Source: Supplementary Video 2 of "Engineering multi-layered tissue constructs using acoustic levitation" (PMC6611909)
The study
The authors use sound waves in a small bioreactor to hold human bronchial epithelial cells (16HBE line) in one plane, away from any surface, so that they gather into a sheet. They then combine these sheets with human fibroblasts (MRC5 line) to model the airway wall, and compare them with epithelial cells added as single cells.

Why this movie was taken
It follows one co-culture after transfer. Epithelial cells were levitated for 2 h, then the sheet was placed on a confluent layer of fibroblasts and cultured for 72 h. The fibroblasts express DsRed and the epithelial cells in the matching figure express GFP, but the movie is greyscale phase contrast, so no fluorescence is seen. Single panel, viewed from above. At the start, the darker patch of packed cells is the epithelial sheet and the elongated cells around it are fibroblasts. Frame interval and scale are not given.

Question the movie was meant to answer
What do the epithelial sheet and the fibroblasts do, in shape, area and position, during co-culture?

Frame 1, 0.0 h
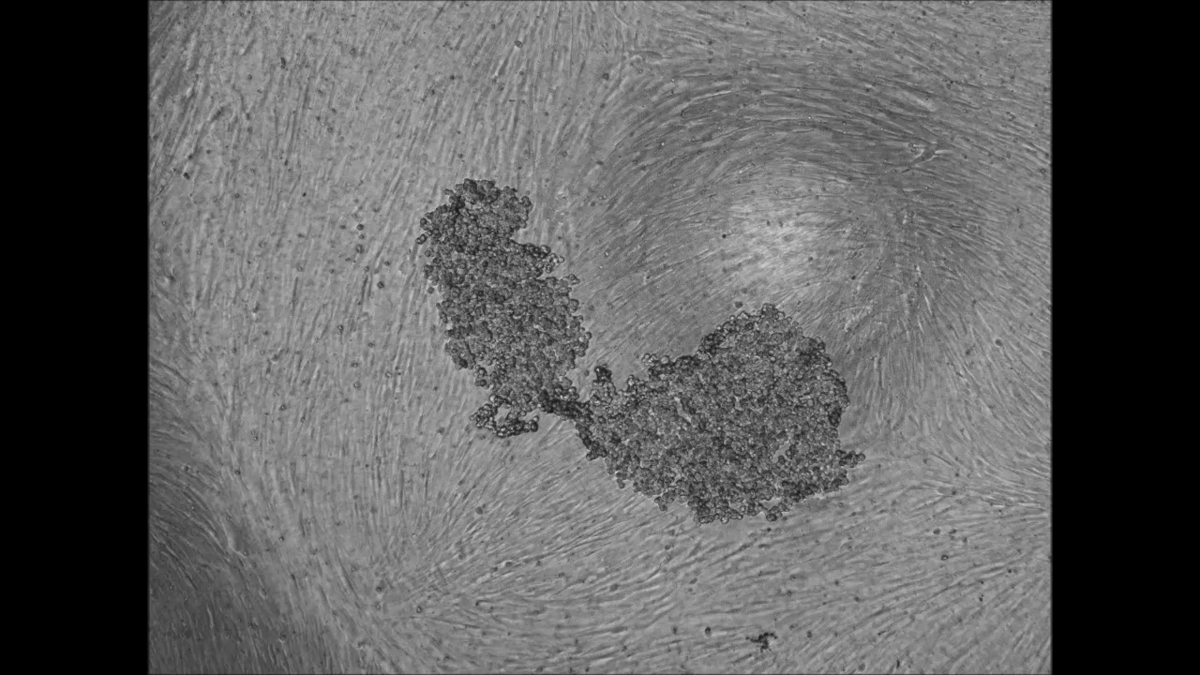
The 16HBE epithelial cells have just come to rest on the fibroblasts as a cohesive raft that has not yet spread. Two broad lobes are joined by a narrow, dense bridge, and the cells are still round and individually outlined, with a scalloped margin, small gaps inside and a looped string of cells near the bridge. Holding together through transfer implies that cell-cell adhesions formed during the 2 h of levitation, in bronchial epithelium chiefly E-cadherin junctions, although phase contrast cannot show them. Darker stretches along the rim and bridge are probably piled or folded cells.

Beneath and around the raft, the MRC5 lung fibroblasts form a confluent layer of spindle-shaped cells aligned in streams that curve and meet at different angles, as crowded fibroblasts usually do. They secrete matrix and pull on it through actomyosin, so they offer the epithelium an adhesive, oriented and contractile substrate.

The experiment sets cohesion against adhesion. If epithelial cells grip one another and contract more strongly than they grip the layer below, the raft should round up and thicken; if adhesion wins, its edges should flatten and advance. Fibroblast traction could also drag or reshape it, and proliferation could enlarge it. The two lobes and their thin bridge make this balance easy to read.

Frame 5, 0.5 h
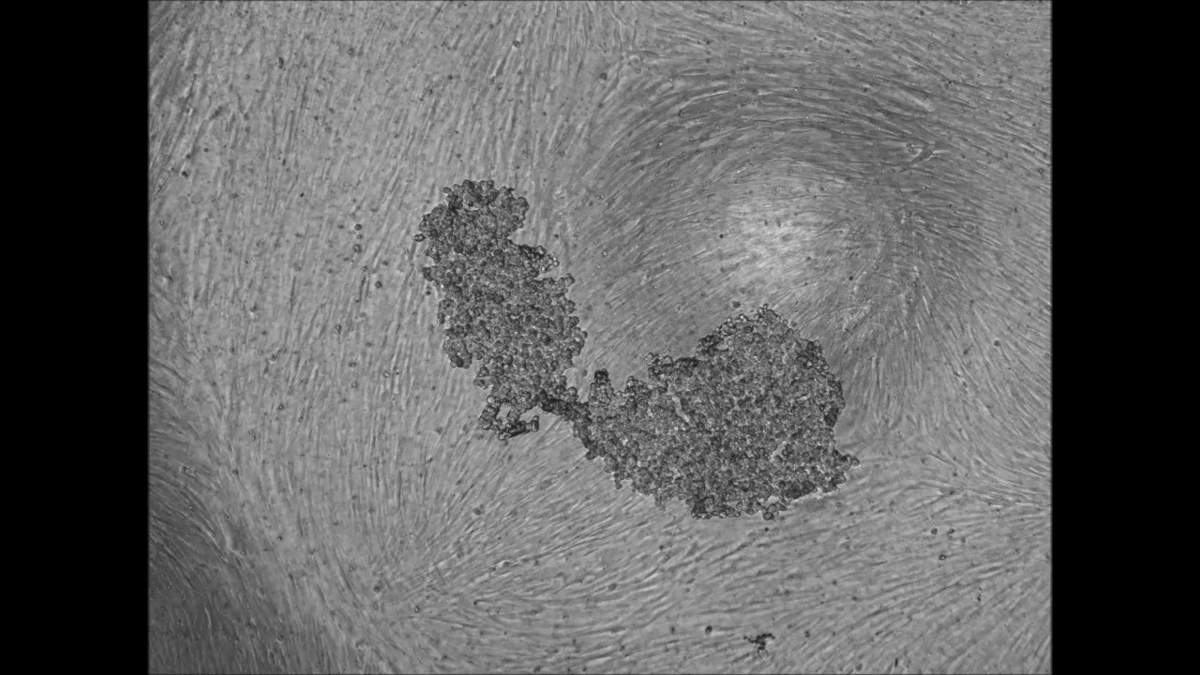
The epithelial raft is starting to tighten slightly, with no sign yet of spreading. Measured against fixed marks in the fibroblast layer, the larger lobe's outer and lower margins have drawn in by roughly a cell's width or less, and the looped string beside the bridge has folded into a more compact clump. The smaller lobe and the bridge hardly move, and the slit-like gaps inside the larger lobe remain open.

This early, small retraction is too fast and too slight to involve growth. It probably reflects round cells enlarging their contacts with neighbours while cortical actomyosin pulls loose edge cells inward, though some settling after transfer could contribute. Cohesion therefore has a slight lead over adhesion to the layer below: the rim cells remain round, with no flattened, advancing edge visible.

The fibroblast streams keep their alignment and position, so there is no sign that fibroblast traction is moving the raft.

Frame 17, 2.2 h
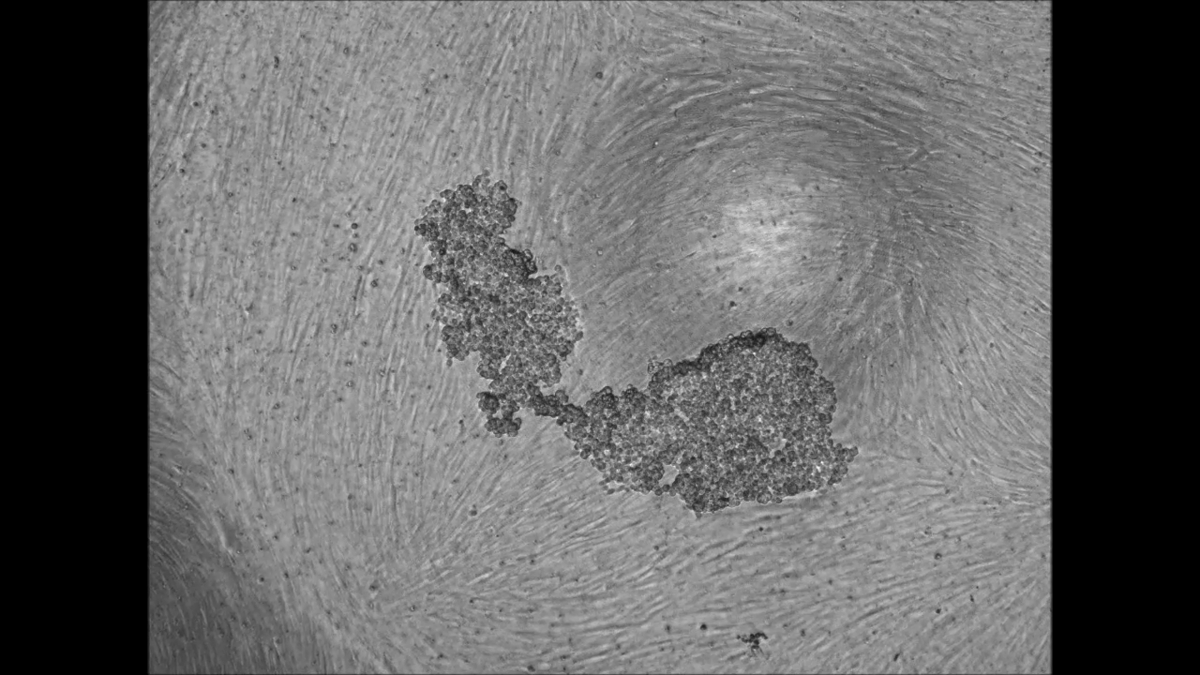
The epithelial raft keeps compacting, and its free edge is now folding or piling inward. Along the larger lobe's margin facing the fibroblast whorl, loose round cells draw in by about two cell widths and merge into a smooth, dense rim, while part of the opposite margin retracts less. Tension along the rim, probably from actomyosin, would pull edge cells onto their neighbours. A dense rim with a smaller outline suggests thickening rather than cell loss, though height is not visible here.

The contraction is uneven. The old slits narrow, yet a new gap opens near the lobe's lower margin by about 1.1 h and persists, probably where neighbouring regions pull apart across weak junctions or where the raft is locally anchored. The string beside the bridge continues balling up, while the bridge holds.

By 2.2 h, a thin pale fringe borders the smaller lobe, possibly the first flattening onto the fibroblasts, but that margin has not clearly advanced. The fibroblast streams keep their pattern, so the reshaping appears to come mainly from the epithelium.

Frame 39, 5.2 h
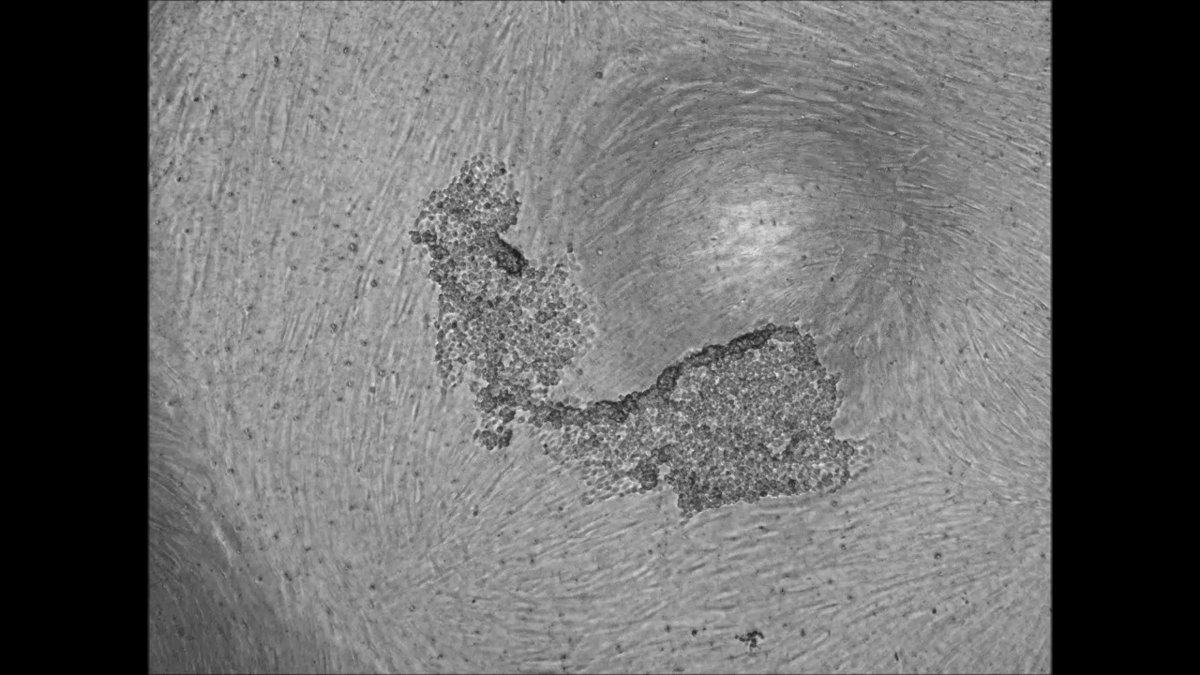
The balance is now splitting by region: adhesion to the fibroblasts is winning in the smaller lobe and along the lower edge near the bridge, while cohesion and tension still dominate the rim facing the whorl. The smaller lobe regains about a sixth more area, the larger only about a twentieth, so by 5.2 h the raft as a whole has already stopped shrinking and begun to spread. From about 2.7 h, the smaller lobe's cells loosen and its margin advances a few cell widths at most, confirming the pale fringe as early spreading. The lobe also pales and its cells separate, so it is probably thinning as cells grip the layer below, likely through integrins. This is too quick for proliferation to be the main cause.

Near the bridge, the lower-edge cells fan out in short rows roughly along the fibroblast streams, suggesting contact guidance. The opposite rim straightens and rolls into a continuous dense cord by about 4.2 h, probably under actomyosin tension, and a similar fold tightens in the smaller lobe.

The gap first widens. By 5.2 h the cells beneath it have parted and its sides have drawn closer, so it becomes a narrow notch open to the raft's margin rather than a healed hole, as expected if cells there pull apart under tension. The fibroblast streams keep their pattern.

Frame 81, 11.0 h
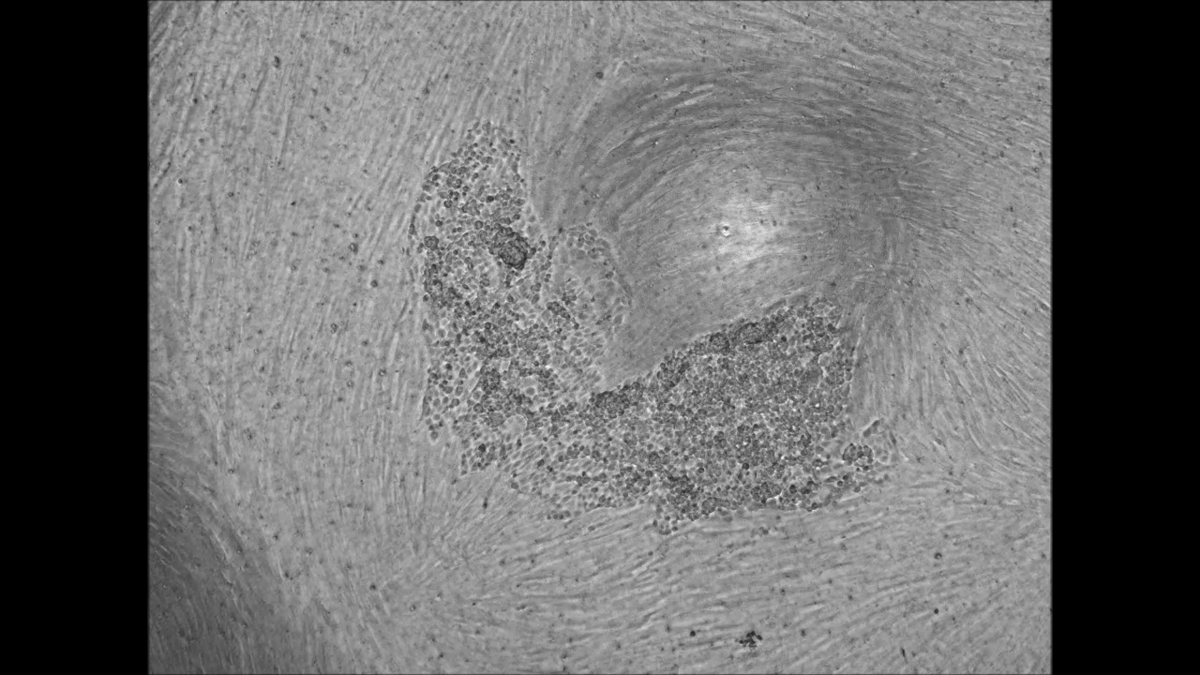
Adhesion to the fibroblasts is now winning across almost the whole raft, and the earlier compaction is reversed. The epithelium covers about 40% more area than at 5.2 h, probably mainly because cells flatten and unpile. A modest contribution from division is possible, but six hours is too short for it to explain most of this gain.

The smaller lobe leads. Its cells facing the whorl flatten from about 8 h into a pale, thin sheet with a scalloped, continuous edge, so they advance together rather than scattering. Actin-driven protrusion and new integrin contacts probably pull the sheet outward while junctions hold it together.

The dense cord loosens from about 8–9 h and by 11.0 h has broken into a few dense clumps with separate cells resolved between them, supporting folding rather than cell loss. The clump by the bridge also disperses, and the bridge broadens. The smaller lobe's knot persists, probably because its cells adhere mainly to one another.

The fibroblast streams largely persist, with perhaps slight bending beside the advancing sheet.

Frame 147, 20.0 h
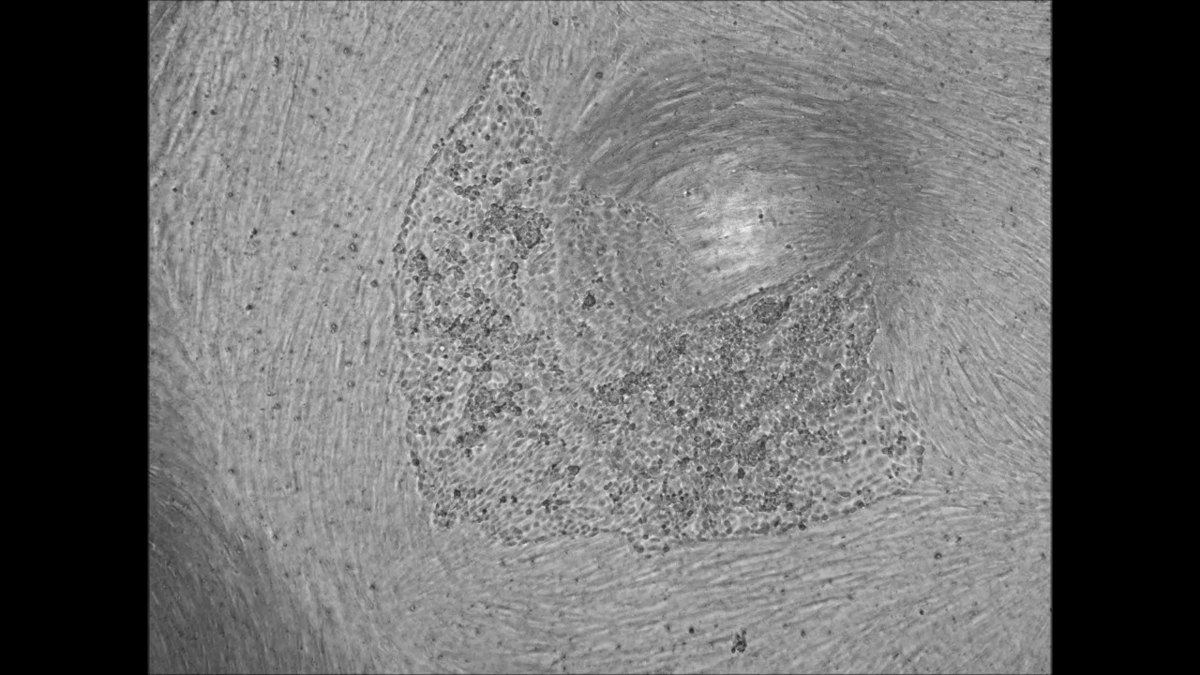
The epithelium is turning from a thick raft into a broad, cohesive sheet, covering roughly half as much area again as at 11 h. The smaller lobe has paled into mostly flattened cobblestone, and its sheet fills much of the notch between the lobes. Cell-substrate adhesion and collective crawling probably drive most of this. Nine hours allows some division, but none can be identified; the paling suggests that flattening contributes much of the gain.

Spreading is biased rather than confined. The smaller lobe's far end tapers into a point and runs about eight cell widths along the neighbouring fibroblast stream, while its outer margin, parallel to its fibroblasts, gains only about three. Cells near the former bridge lie elongated along their stream, strengthening the case for contact guidance. The larger lobe lags, its core still piled and its whorl-facing rim advancing only two to three cell widths, though its corner is drawn out toward converging fibroblasts.

The smaller lobe's knot holds until about 18.5 h, then loosens by 20.0 h, so its cohesion was only slower to yield. The fibroblast whorl's exposed centre becomes smaller mainly because the epithelial sheet moves onto it: its uncovered bands stay within half a cell width of where they were, with at most a slight turn on the far side.

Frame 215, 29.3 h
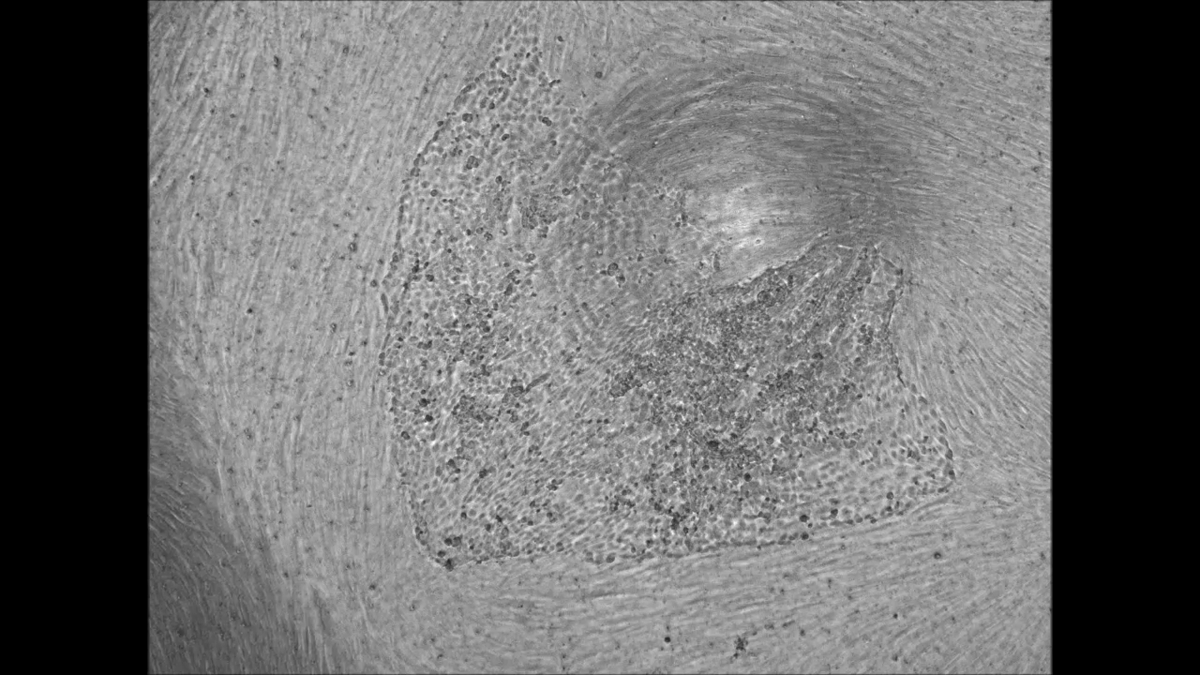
The epithelium is still spreading as one sheet but more slowly, covering roughly a quarter more area than at 20 h against about half in the preceding nine hours. Slowing is expected as piled cells, a store of extra area, are used up: the smaller lobe's clumps and knot have largely dispersed into flattened cells. Division may now contribute, but none is identifiable.

Advance follows fibroblast orientation. The smaller lobe's tip extends about five cell widths along its stream, while its flank, crossing that grain, gains two to three. The outer margin, parallel to its fibroblasts, stops advancing from about 22 h, and the lower margin smooths into a line almost parallel to its own, gaining about one cell width. Such fibroblasts may guide the cells or slow them. Between the lobes, cells form elongated diagonal streams, reflecting contact guidance or stretching by neighbouring cells.

The larger lobe's core loosens but stays piled, and its upper corner draws into streaks toward converging fibroblasts, perhaps under their traction. The notch sheet pushes further into the whorl, whose exposed centre shrinks. The fibroblasts just ahead of the sheet hardly move while it advances, which favours the epithelium climbing over them rather than pushing them aside, though phase contrast cannot prove it.

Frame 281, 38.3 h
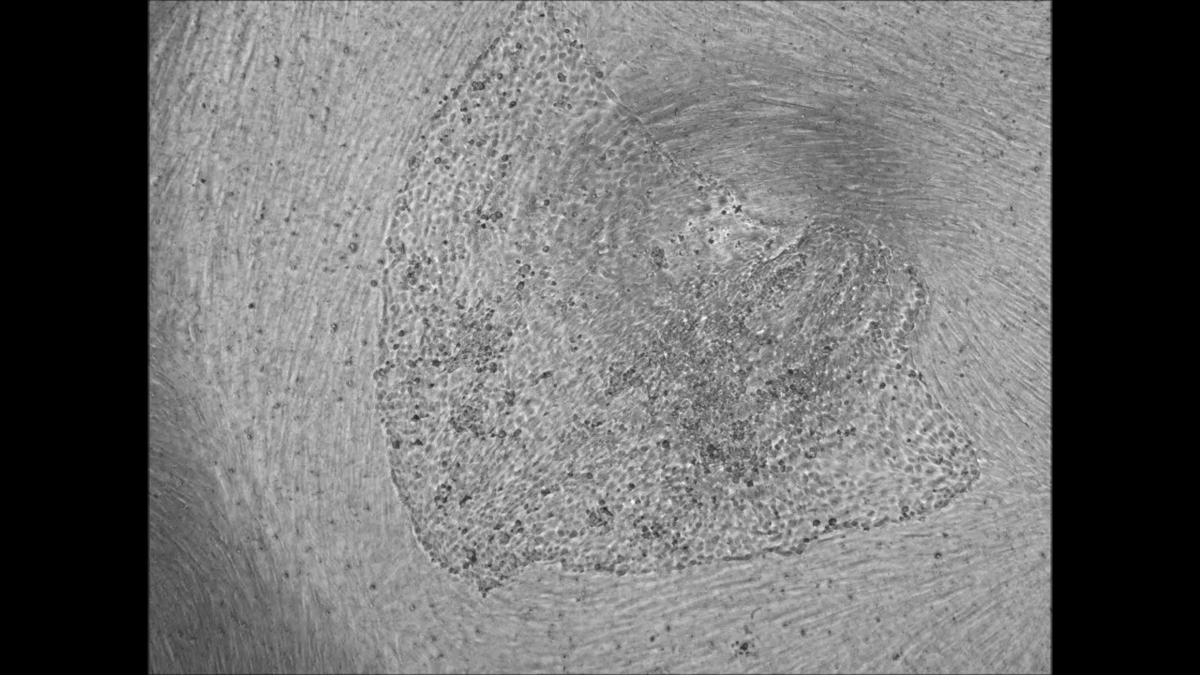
The epithelium is closing its remaining notch, mainly because the smaller lobe's sheet sweeps across the whorl's open centre while the larger lobe's rim edges forward only a little to meet it. A small pale patch dotted with round, dark cells remains. Covered area rises only modestly, perhaps 15%, though the smaller lobe's tip leaves the field by about 33 h. The slowing fits a dwindling store of piled cells: the larger lobe's core contracts and pales at its edges as cells move into the flat sheet. Division could contribute but is not identifiable.

The smaller lobe's whorl-facing flank advances several cell widths and becomes a sharp, straight front cutting across the fibroblast bands. Contact guidance therefore biases spreading without confining it; edge tension, perhaps from an actomyosin cable, may straighten this front. The lower margin, parallel to its fibroblasts, gains only a little over one cell width.

The larger lobe's streaked corner rounds outward and its cells bend into an arc, then its outward advance stalls from about 32 h. The whorl's uncovered bands stay in place and turn by only about ten degrees on their far side, so the sheet is not pushing them away. Much of their flatter look comes from the curved near side being covered. Fibroblast contraction or realignment could account for the small turn.

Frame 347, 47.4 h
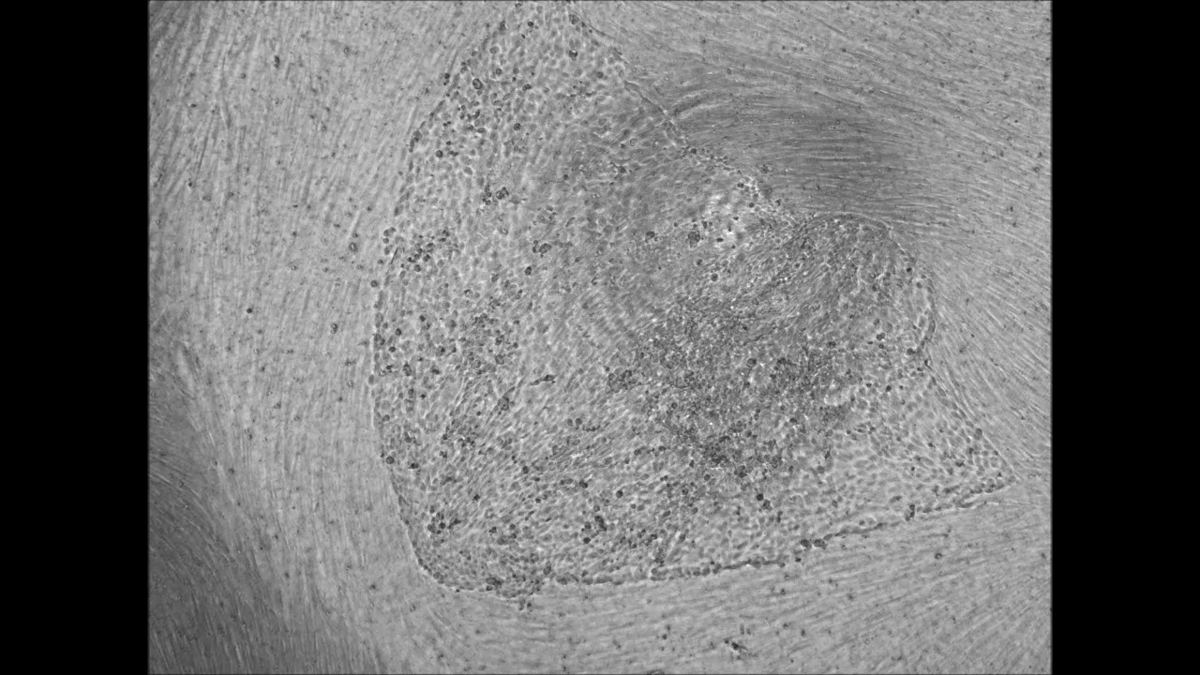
The two lobes now nearly form one sheet. By 47.4 h, a nearly continuous front closes off the notch from the whorl side, leaving a smaller pale patch with round, dark cells behind it. Whether that patch is bare or thinly covered is unclear. Visible area grows by under a tenth, so spreading is slowing further even though the larger lobe's core remains densely packed. Stored cells are therefore not exhausted, and junctional cohesion or tension at the edge may now be limiting.

The margin is smoothing: the spike at the lower corner rounds off as cells fill beside it, and the larger lobe's whorl side bulges into a smooth arc, as edge tension would favour. The exception is the corner at converging fibroblasts, which advances steadily by three to four cell widths and sharpens, consistent with continued contact guidance.

Within the sheet, dark, curved bands continue the fibroblast whorl, suggesting that the epithelium overrides at least some fibroblasts, though elongated epithelial cells could look similar.

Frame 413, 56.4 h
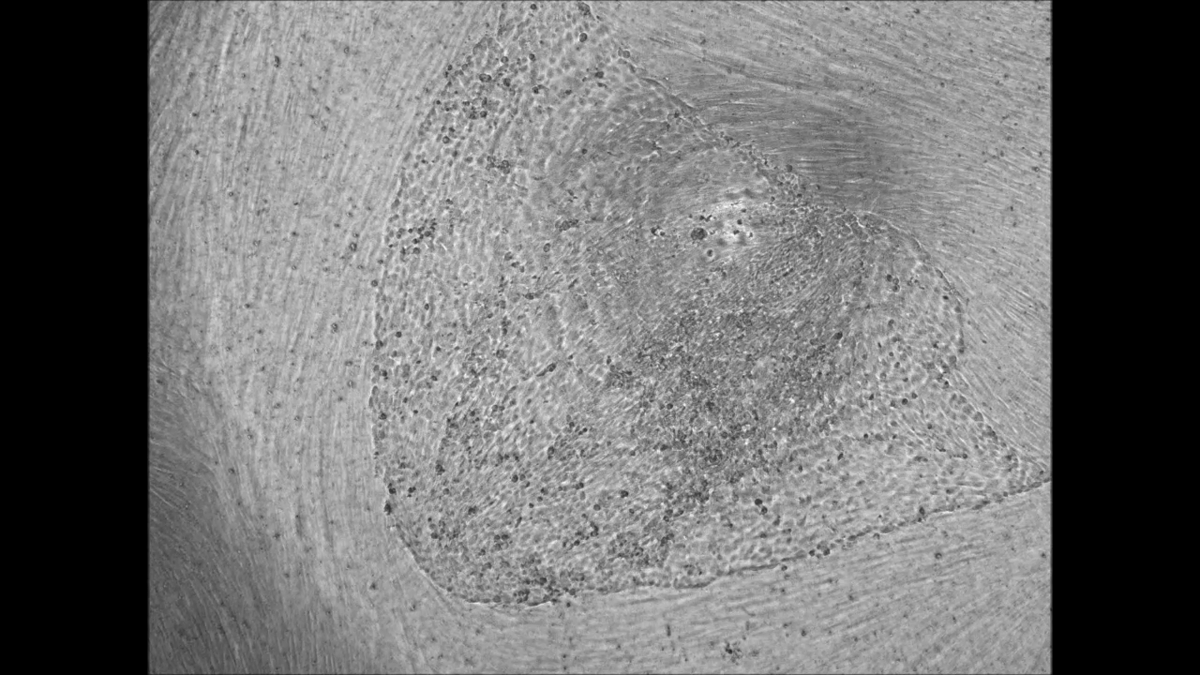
The two lobes now form one epithelial sheet that is still gaining ground slowly, with visible area up by just under a tenth, much as in the preceding nine hours. Its front passes the whorl centre and advances two to three cell widths across the fibroblast bands, filling the last dent where the lobes met. The larger lobe's whorl side bulges a further two to three cell widths, while the corner at the converging fibroblasts keeps extending steadily, about four cell widths, and reaches the edge of the field by 56.4 h. The outer and lower margins beside parallel fibroblasts move by a cell width or less, apart from the rounded lower corner.

Concentric bands now show more clearly inside the epithelial outline and continue the whorl, strengthening the case that the sheet overrides the fibroblasts. The pale patch stays at the whorl's centre rather than closing like a wound. It lies where the bare whorl was already palest before any epithelium arrived, so it is more likely the fibroblast core showing through than a hole in the sheet, although a small gap cannot be excluded.

The larger lobe's core thins at its flanks and some small clumps disperse, so unpiling probably still supplies cells, perhaps alongside unseen division.

